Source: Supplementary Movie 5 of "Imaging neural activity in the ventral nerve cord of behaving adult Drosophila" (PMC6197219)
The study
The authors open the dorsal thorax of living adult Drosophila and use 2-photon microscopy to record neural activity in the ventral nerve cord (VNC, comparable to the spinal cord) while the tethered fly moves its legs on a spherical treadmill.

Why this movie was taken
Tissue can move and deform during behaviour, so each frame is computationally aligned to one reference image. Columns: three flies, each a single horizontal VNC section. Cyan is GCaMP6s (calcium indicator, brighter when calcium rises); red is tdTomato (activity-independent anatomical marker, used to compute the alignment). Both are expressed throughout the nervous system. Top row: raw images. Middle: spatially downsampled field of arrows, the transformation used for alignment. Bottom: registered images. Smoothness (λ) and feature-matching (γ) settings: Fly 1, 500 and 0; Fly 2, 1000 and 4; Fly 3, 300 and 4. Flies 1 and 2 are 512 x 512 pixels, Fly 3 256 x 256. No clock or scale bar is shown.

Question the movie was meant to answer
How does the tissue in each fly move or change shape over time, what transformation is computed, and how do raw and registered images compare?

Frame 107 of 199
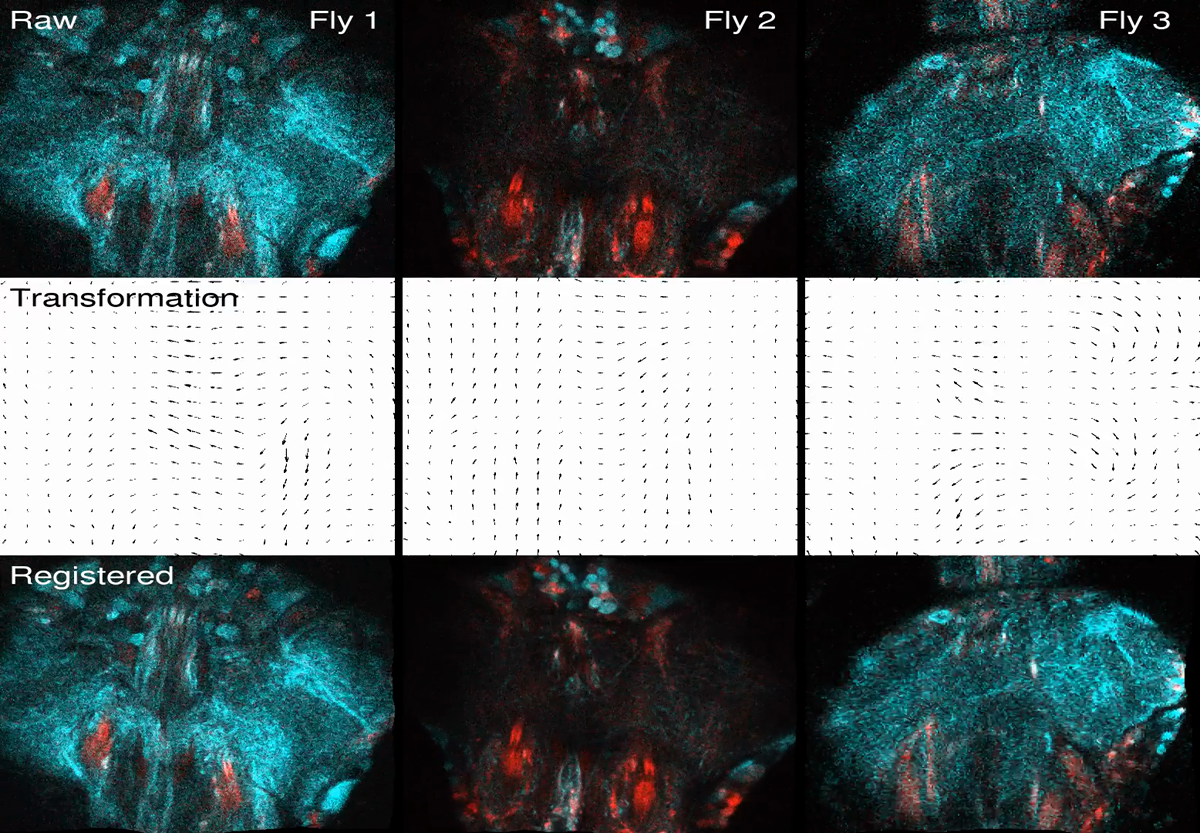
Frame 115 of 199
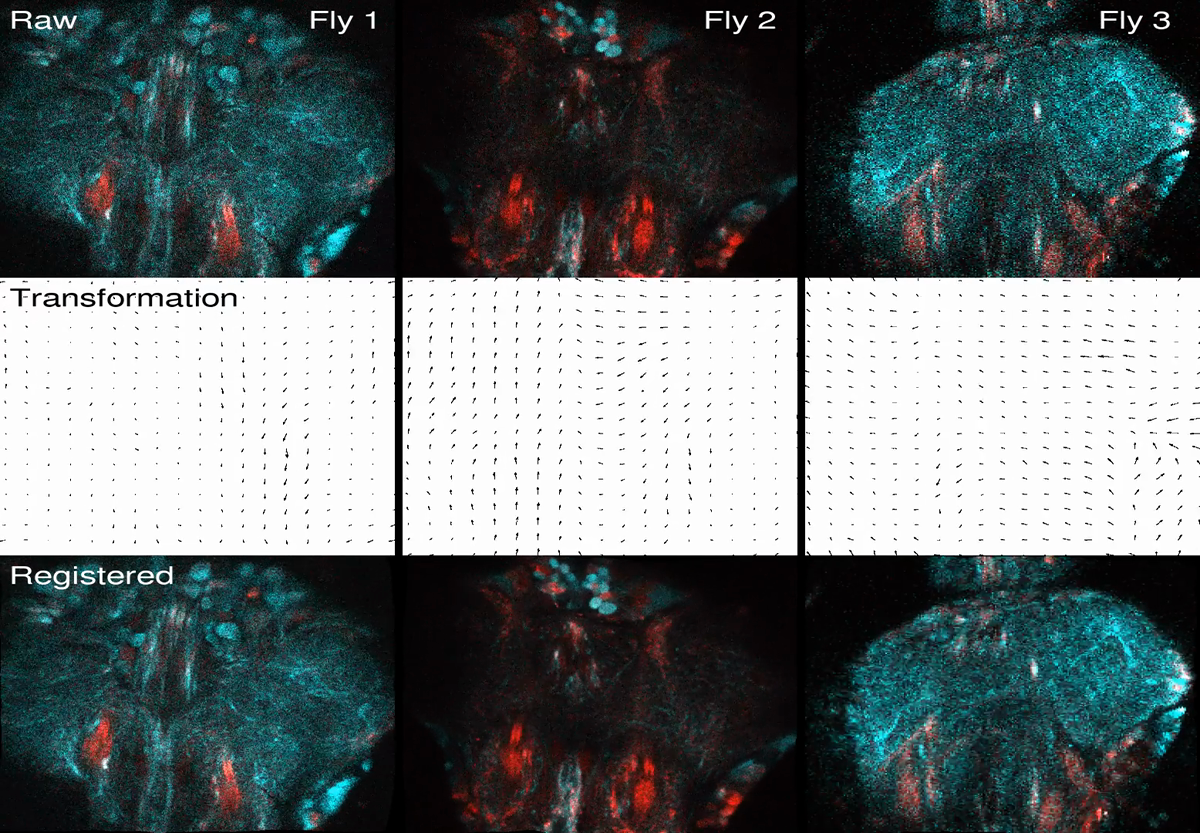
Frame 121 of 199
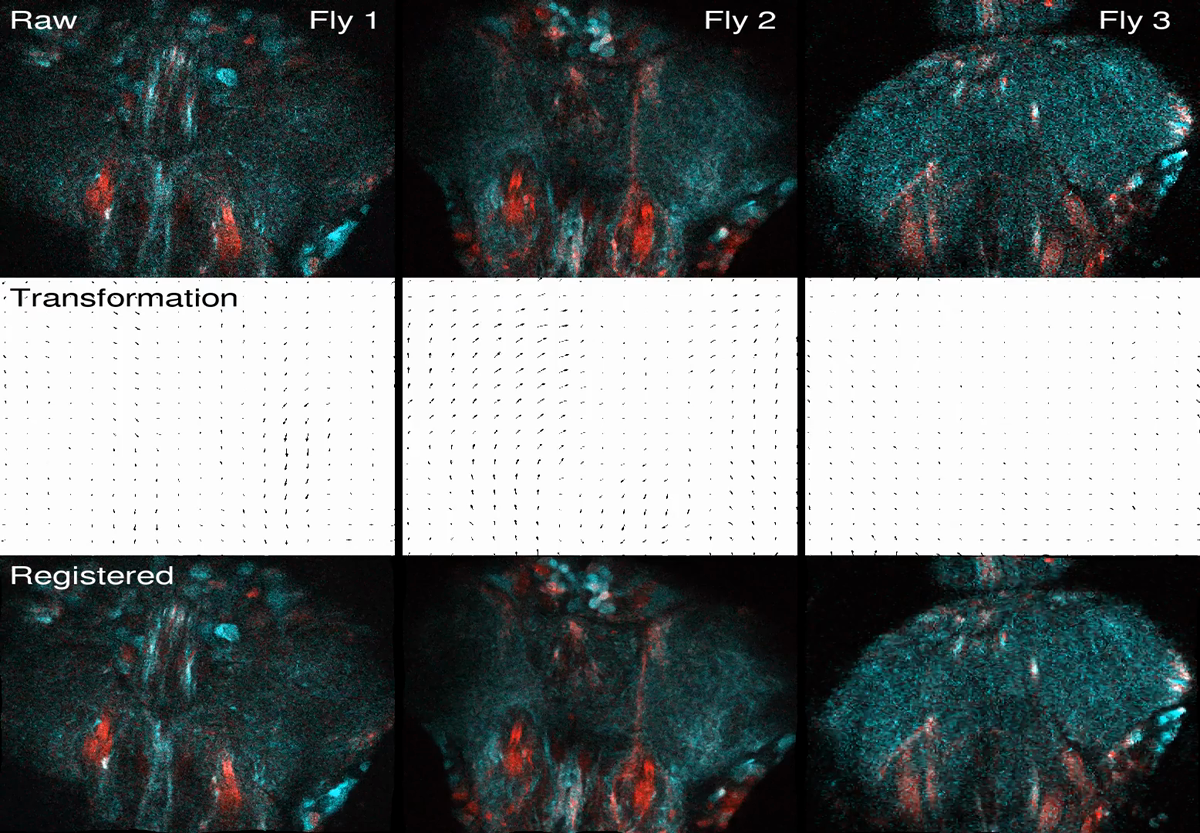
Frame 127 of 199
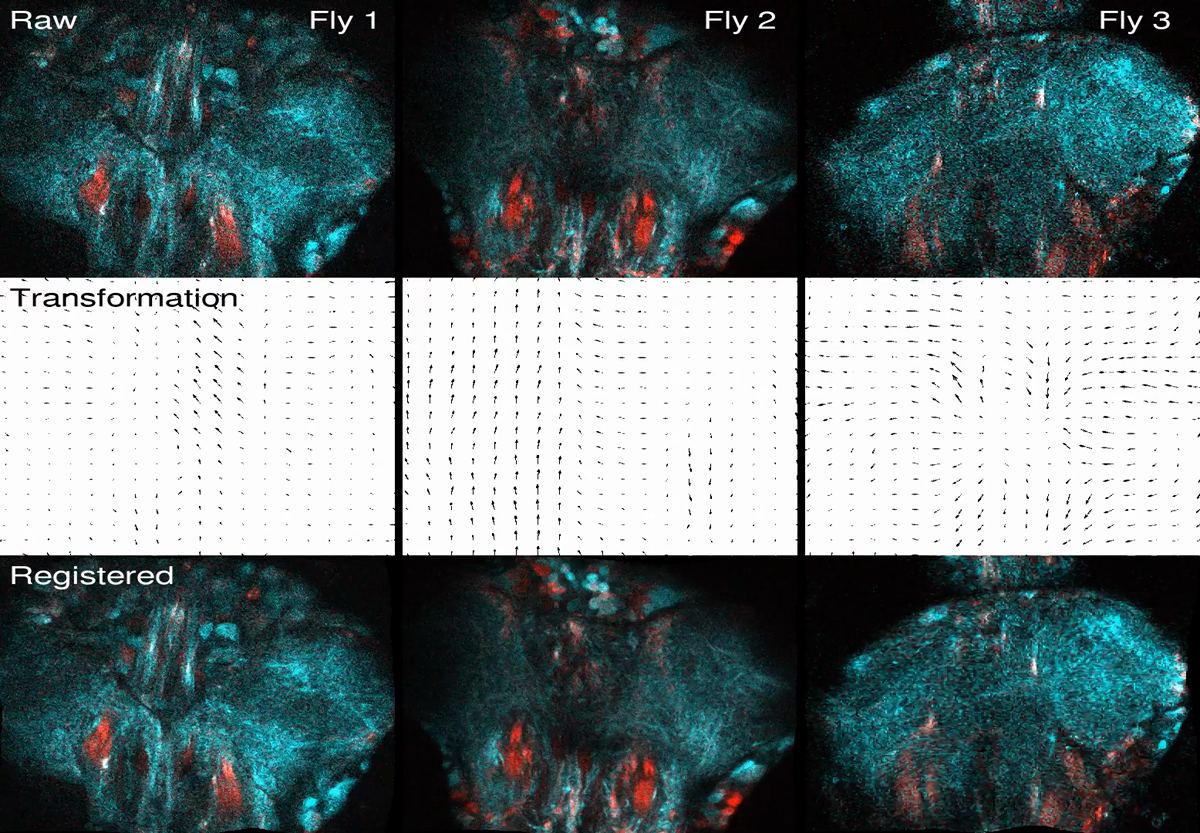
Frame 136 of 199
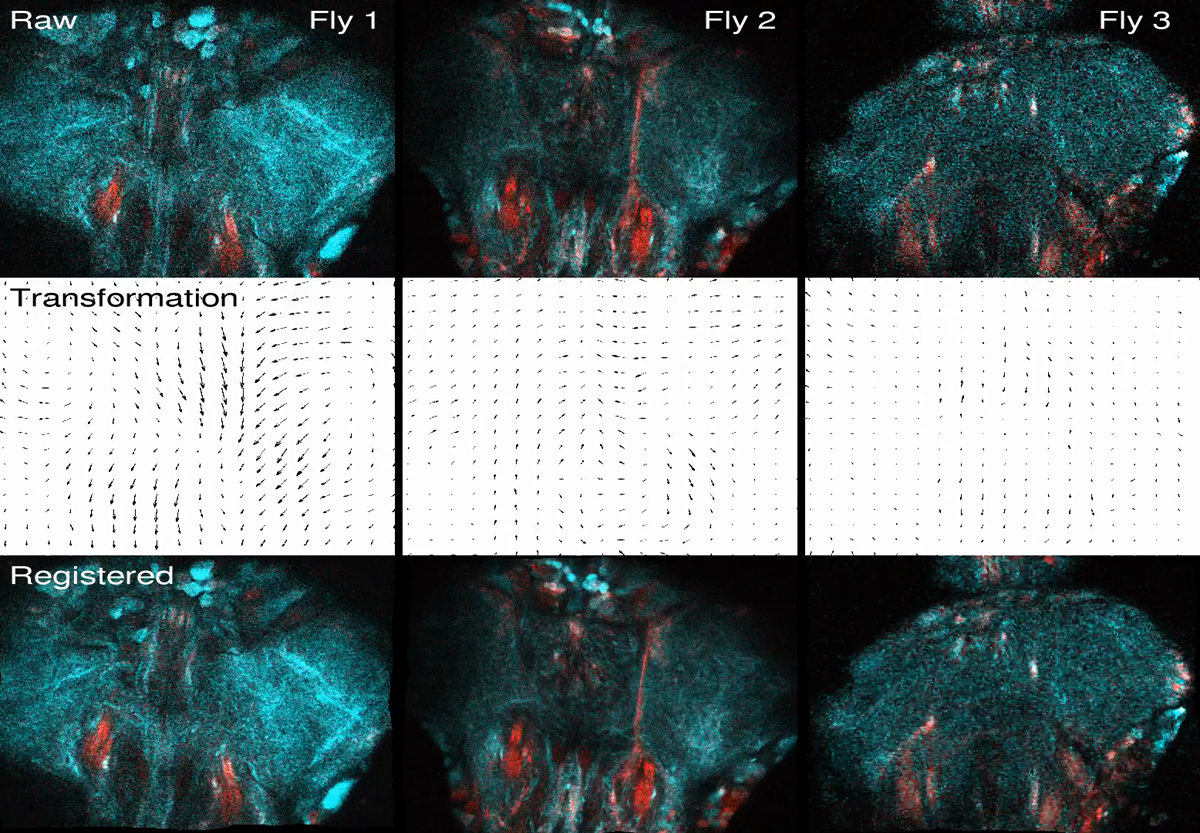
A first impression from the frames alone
Two recurring calcium patterns, each tending to pair with its own deformation pattern. Frames show two repeatable bright states rather than one state of varying strength. In one (107-108, 131, 173, 176), GCaMP6s is strongest around the posterior tracts on both sides plus a compact anterior-lateral patch, with mixed, sideways or weak arrows. In the other (30, 40, 136, 159, 182, 199), signal fills the lateral fan and oblique bundle, mostly with arrows along the body axis (40 is more mixed). The movie switches from the first to the second between 131 and 136 and again between 176 and 182. Earlier notes link the first to walking or turning and the second to foreleg rubbing in the companion recording. Inference: different movements recruit different neuropil zones, and the tissue push may itself mark the behaviour. Alternative: the axial push tilts the section so that different neurites are sampled.

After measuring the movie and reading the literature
Walking and grooming light different nerve-cord zones
In one fly, walking and foreleg grooming light up different parts of the nerve cord, as the paper already maps; the tissue also slides backward and stays there in all four filmed grooming bouts, and that slide itself may explain part of the change in pattern.

This concerns one fly. The tests that would settle the cause, volumetric imaging and a second fly with leg video, cannot be run here, and one test I could run went partly against a purely neural reading.

The two calcium patterns are real and are the paper's own result. An unlabelled decomposition gives one component in the oblique bundle and lateral fan, and another around the posterior tracts with an anterior-lateral patch (83.5% of variance). By eye these are the published grooming and walking maps of Fig. 2b,c. Movie 2 is the same recording, matched frame by frame. With slow calcium decay allowed for, ball motion predicts the posterior component (r=0.93) and motion in front of the head predicts the fan (r=0.89). The fan component exceeds the posterior one in 8 of 13 grooming frames and 0 of 43 walking frames. They behave as two blended components, without a gap between states.

The deformation pairing needs narrowing. The tissue is held posteriorly in 4 of 4 filmed grooming bouts (median shift 3.3-5.3 px) and in none of 9 walking bouts (0.0-1.8 px). Brief pushes nevertheless occur in 6 of 9 walking bouts, some as walking gives way to grooming, and only 12 of 28 pushed frames are fan-dominated. Of two earlier candidate bouts, known only from Fig. 2d shading, one is sustained and one weak. Walking has no sideways signature.

Does the push create the grooming pattern by moving the section? It contributes. Between consecutive walking frames, more push means more fan signal (r=0.70) and less posterior signal (r=-0.69; n=31). Extrapolated, that slope explains 4.9 of the 14.4 fan gain but 7.6 of the 11.7 posterior loss from walking to grooming. It does not explain everything: the corrected fan signal remains 14.6 in grooming against 5.0 in walking, and the pattern persists after the tissue returns (frame 139 correlates 0.89 with 136).

Seen: two zones, their behavioural correlates, and a sustained shift with grooming. Untested: what pushes the tissue, whether movement affects activity, and whether other flies do this. The paper states that tissue deforms during behaviour, but I found no panel linking deformation to behaviour or activity (Figs 1 and 2, Supplementary Fig. 4). What remains new is a modest mechanical correlate and a warning that single-plane maps may be biased by it.

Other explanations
1) The push moves the section, so one activity pattern is cut at two depths. As sole cause about 10%; as a material contributor about 75%. For: +0.70/-0.69 frame-to-frame coupling in walking; corrected W1 in grooming rises from 14.9 to 21.9; tdTomato falls 1.8 of 31 in grooming; present dy adds to the foreleg model (R2 0.79 to 0.83). Against: W0 persists at dy<1.5 in 8 frames (32, 33, 40-43, 138, 139); W0 stays about three times higher after correction; in still frames dy and W0 changes correlate -0.22.

2) One state of varying strength: about 3%. Against: opposite-signed PC2 (8.4% of variance) and W0/W1 reversals.

3) An axial push alone marks grooming: about 5%. Against: 8/43 walking frames and 6/9 walking bouts include one. A sustained push fits better: 4/4 vs 0/9.

4) Two discrete brain states: about 10%. Against: continuous mixing fraction; calcium decay blurs switches, so hidden discrete states are not excluded.

5) Registration warping: under 3%; patterns are visible in raw panels.

6) Bleed-through or bleaching: under 2%; red mean 27-31 while green runs 35-86.

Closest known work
Nearest: PMC6197219 (source, opened): same recording, same two maps, traces and behaviour. Left as new: grooming bouts carry a sustained posterior shift (4/4 bouts vs 0/9 walking bouts, one fly), and the shift may account for about a third of the W0 gain and two thirds of the W1 loss between the states.
PMC9411199 (opened, passages): same optic-flow correction and pan-neuronal prothoracic imaging; deformation treated as noise in those passages.
PMC10076225 (opened, passages): ascending neurons encode walking or foreleg states; coronal imaging chosen to avoid behaviour-related deformation.
PMC9605690 (opened, passages): separate walk- and head-groom-encoding descending neurons; different site.
PMC6395010 (opened, passages): brain-wide activity rises in walking, only locally in grooming; brain, not VNC.
The search covered PMC titles and abstracts only.

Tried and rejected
Sideways arrows as partner of the walking pattern: rejected. Discrete states: weak only. 'Any axial push means grooming': rejected, 8/43 walking frames. 'The push does not contribute to the pattern', my earlier leaning: rejected by the within-walking coupling. Flies 2 and 3: different maps; dy correlations -0.53/0.33 and -0.10/0.34; the R2 printed there is invalid because weights had been rescaled. Mann-Whitney P=3.5e-6 treats frames as independent; bout counts and circular shifts are preferred. My video threshold for grooming was chosen by eye before the bout counts. First script ran out of memory, redone in a check.

